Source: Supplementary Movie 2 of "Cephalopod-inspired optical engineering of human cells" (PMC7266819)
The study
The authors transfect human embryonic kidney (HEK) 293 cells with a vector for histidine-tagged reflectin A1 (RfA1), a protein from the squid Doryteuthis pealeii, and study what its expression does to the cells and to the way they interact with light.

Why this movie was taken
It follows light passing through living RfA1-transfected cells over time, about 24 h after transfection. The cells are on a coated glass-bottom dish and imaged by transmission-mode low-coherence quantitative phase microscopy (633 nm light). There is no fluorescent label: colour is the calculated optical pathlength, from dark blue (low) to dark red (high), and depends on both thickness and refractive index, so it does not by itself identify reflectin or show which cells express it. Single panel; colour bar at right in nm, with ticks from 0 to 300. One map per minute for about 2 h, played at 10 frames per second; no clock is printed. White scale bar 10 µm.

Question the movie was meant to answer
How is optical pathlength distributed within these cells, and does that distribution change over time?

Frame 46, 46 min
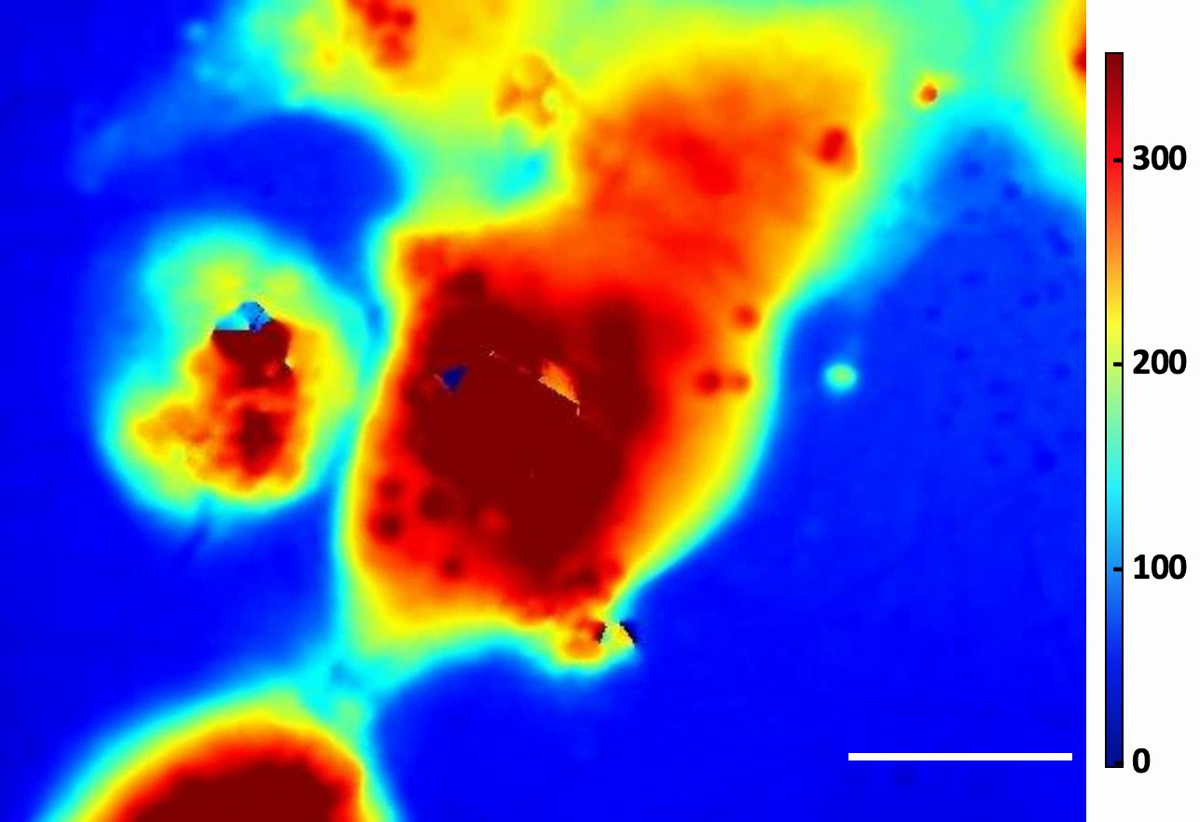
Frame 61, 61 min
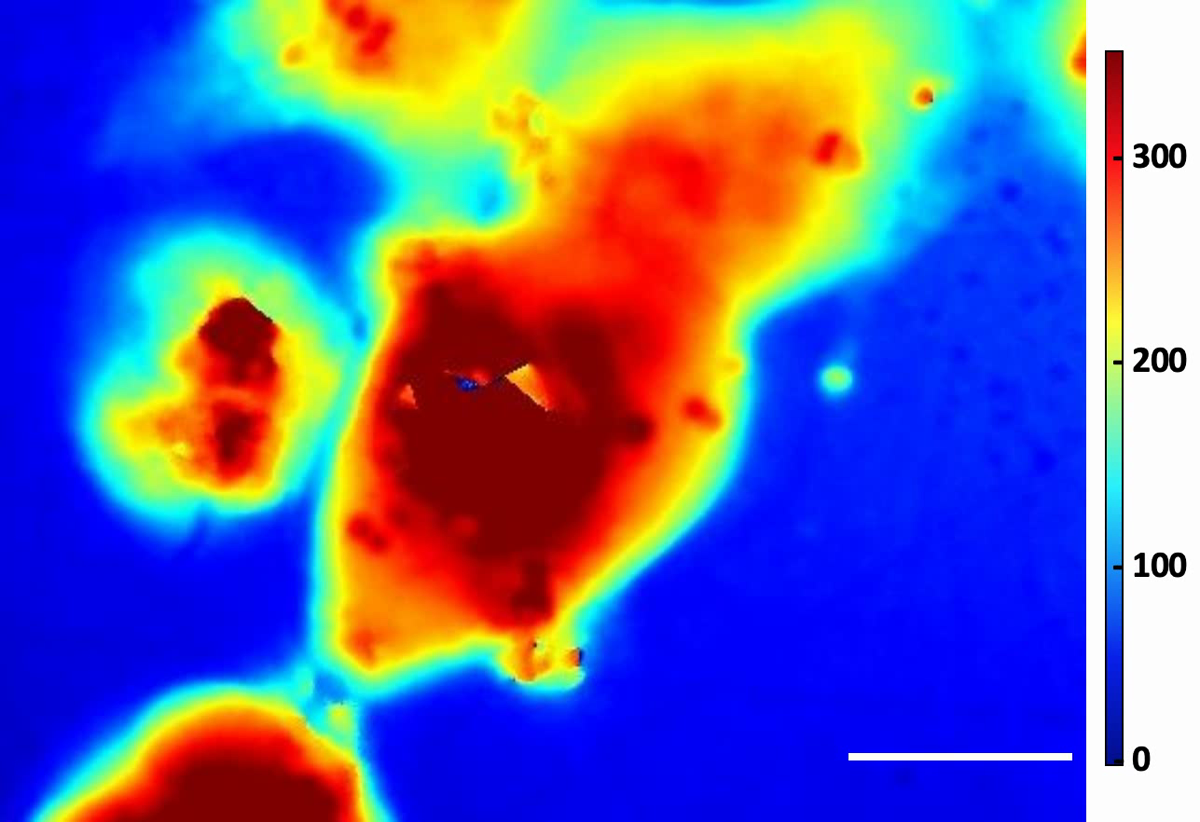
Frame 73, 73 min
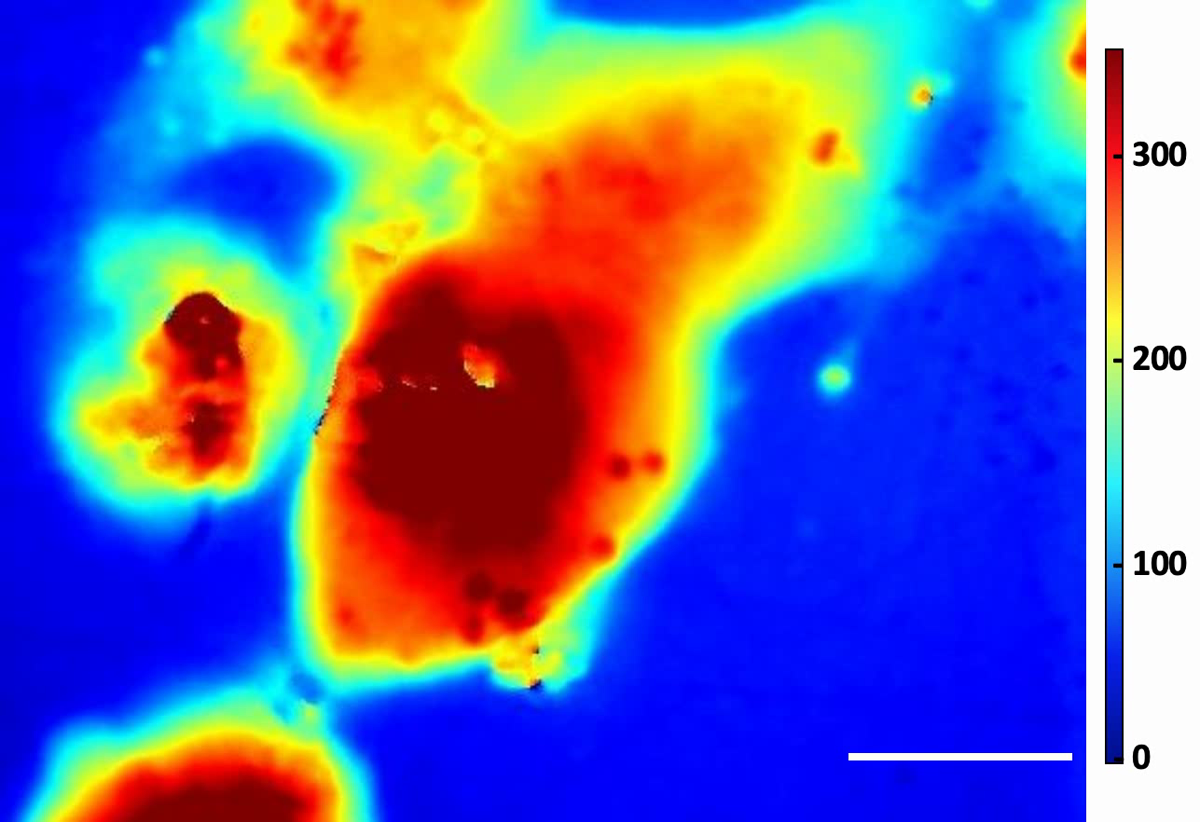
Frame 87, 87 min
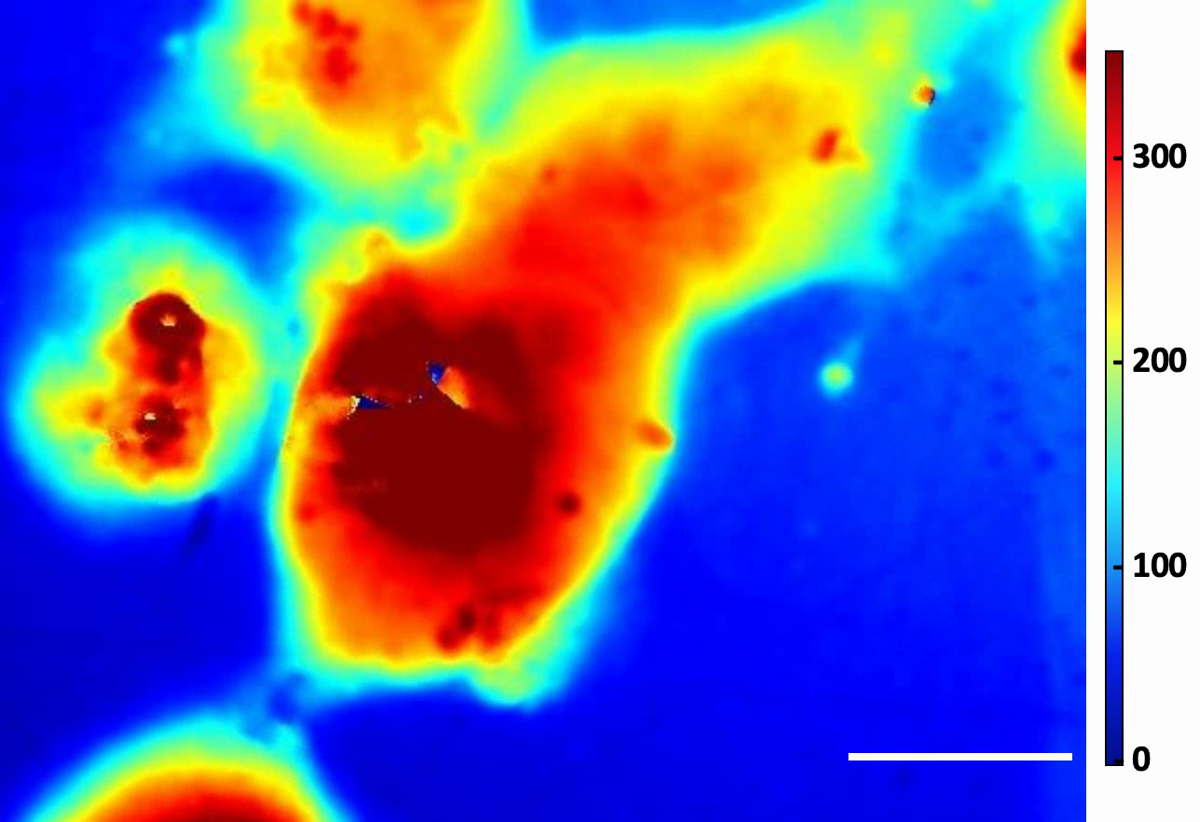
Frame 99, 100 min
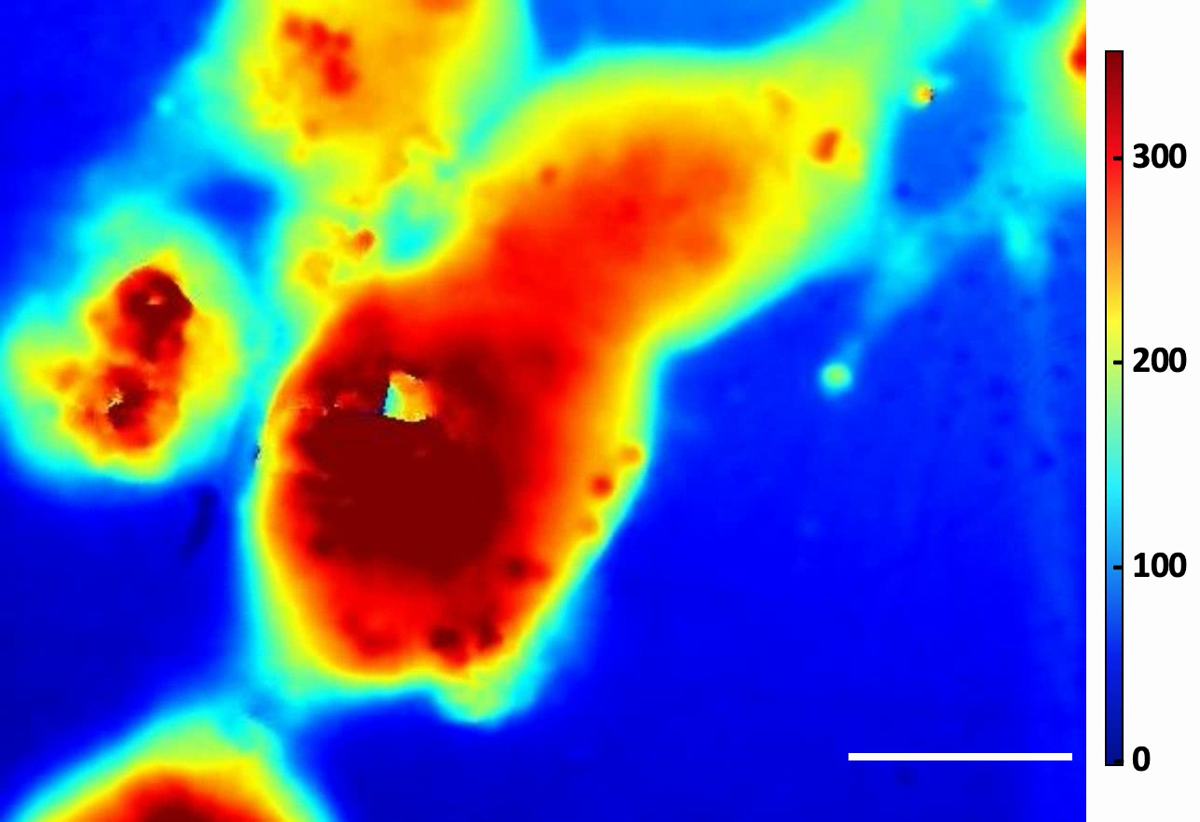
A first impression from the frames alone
Dense bodies collect into an arc at the lower pole while the saturated core shrinks. Seen: few discrete bodies lie below the core early on. Several appear there by 46 min, and by 120 min many similar bodies, about 1-1.5 µm wide, line the lower border in an arc. The near-saturated area falls over the movie (about 90 to 70 µm² in the earlier measurement). Some bodies arrive from elsewhere, and some seem to emerge from the core edge. Inference: the core may be a packed cluster that sheds or releases discrete bodies, with delivery biased to one pole. The alternative is that the cytoplasm there changed in height and uncovered bodies that were already present.

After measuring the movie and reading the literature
Dense bodies gather at cell's lower edge
In one cell of a reflectin-transfected culture, dense bodies move and gather along the lower edge by two hours, as the authors briefly reported, but where most of them come from cannot be followed and release from the large dense core is not shown.

What cannot be tested comes first. There is one cell, one projection, one image per minute, no label and no untransfected movie. Composition, cause and the origin of most bodies are therefore open.

The arc is real. The paper's other movie is the phase rendering of the same field, and there the bodies are sharp dark discs. About ten or more line the lower edge at frame 119 (by eye). A detector that recovered 106 of 120 implanted discs shows a jump at about frames 31-50, a dip and a modest later rise. With ruffle texture excluded the means go from about 1 at the start to 6-7 at the end, and the rise after frame 40 is weak (rho 0.25); with it included there was no trend.

The shrinking core is not robust. Area above 345 nm falls from 89 to 70 um2, but above 320 nm it stays at 119 and 118. In phase the early saturated region is a granular oval plus a group of separate bodies on its left. The oval loses area mainly in the first 20 frames.

Is the core the source? Tracks start near it no more than chance: 5 of 44 starts, against 13% of the available area. An earlier version of this test was biased and is withdrawn. Pole number does not follow core area. One or two bodies do separate from the core's edge, but passing above or below would look the same.

Do they come from the flanks? Only 3 of 48 tracks enter that way at one linking distance, and 2 enter while 1 leaves at another. By eye a few more slide in from the right margin in frames 41-45 and 91-93, with jumps too large to link safely. The detected total outside the core rises, which speaks against simple movement among visible places and leaves room for bodies coming into focus. Pathlength at the pole rose, contrary to thinning, but the bodies contribute to that rise. Redistribution is the leading account, at about 0.5.

The source paper already says these structures move and 'occasionally congregated near the membranes', and Fig. 3c shows this cell 30 min apart. Reflectin identity rests on fixed cells, with untransfected TEM as contrast. Absolute sizes are uncertain because the two movies' 10 um bars differ nearly twofold.

In short: an already mentioned gathering, seen in one cell, with the core-shedding reading unsupported but not excluded.

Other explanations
1) Core sheds bodies to the pole. FOR: >345 nm area falls; total outside rises; one of the two 'left to pole' tracks (frames 44-64) begins at the oval's edge and moves away, and a body separates from the right core edge in frames 74-81. AGAINST: 5 of 44 track starts lie within 1.25 core radii (11%), equal to that band's share of area (13%), so no enrichment; pole count does not follow core area (rho -0.15, p=0.11; smoothed differences -0.004); >320 nm area flat. Core texture can hide bodies passing over or under. About 0.12. 
2) Bodies uncovered by focus or height change. FOR: single projection; total rises; 25 of 44 starts and 20 of 40 ends fall at 2-2.5 core radii, so bodies appear and vanish in place at the pole, which is also what merging and broken tracks give. AGAINST: median pathlength at the pole rises from 278 to 323 nm, contrary to thinning, though it includes the bodies; some visibly travel in. About 0.3. 
3) Identity: droplets, lysosomes or transfection complexes. FOR: no label here; droplets and loaded late endosomes show without label. AGAINST: reflectin clusters in fixed transfected cells, not in the untransfected TEM shown. Not resolved; independent of 1 and 2. 
4) Colour-scale artefact: rejected for the arc, likely for much of the core trend.

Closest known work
Nearest: PMC7266819 (source, opened). Same cell and movies; states movement and congregation near membranes. What is left: only the approximate time course and the negative test of core origin, in one cell. PMC9259870 (passages opened): GFP-RfA1 condensates in the cytoplasm of HEK-293T cells; no gathering over time in the passages read. PMC6922317 (passages opened): label-free refractive-index imaging of lipid droplets and late endosomes, no reflectin. Not opened: PMC8982589 (peripheral lysosome trafficking, abstract), PMC11927725 (RfA1 phase separation in vitro, abstract).

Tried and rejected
My first core-origin test (3 of 32 starts near the core) was biased: the pole region almost excluded the near-core band. Replaced by an area-normalised test including the flanks (5 of 44 against 13% of area). In a check, one left-to-pole track in a check began at about (353,703), at the junction with the neighbouring cell, and its 62-frame right-to-pole track did not recur; neither is used. With 28 px linking, 44 of 49 pole tracks started in the pole. 'No trend from frame 40' held only with ruffle texture included. A strict detector missed large bodies; the first revised run returned nothing; the texture measure of the core gave zeros; the angular kymograph was dominated by the ruffle. Literature searches for reflectin time-lapse gave nothing closer. Three-dimensional tracking, reflectin/lipid/lysosome labels and untransfected time-lapse cannot be run here.

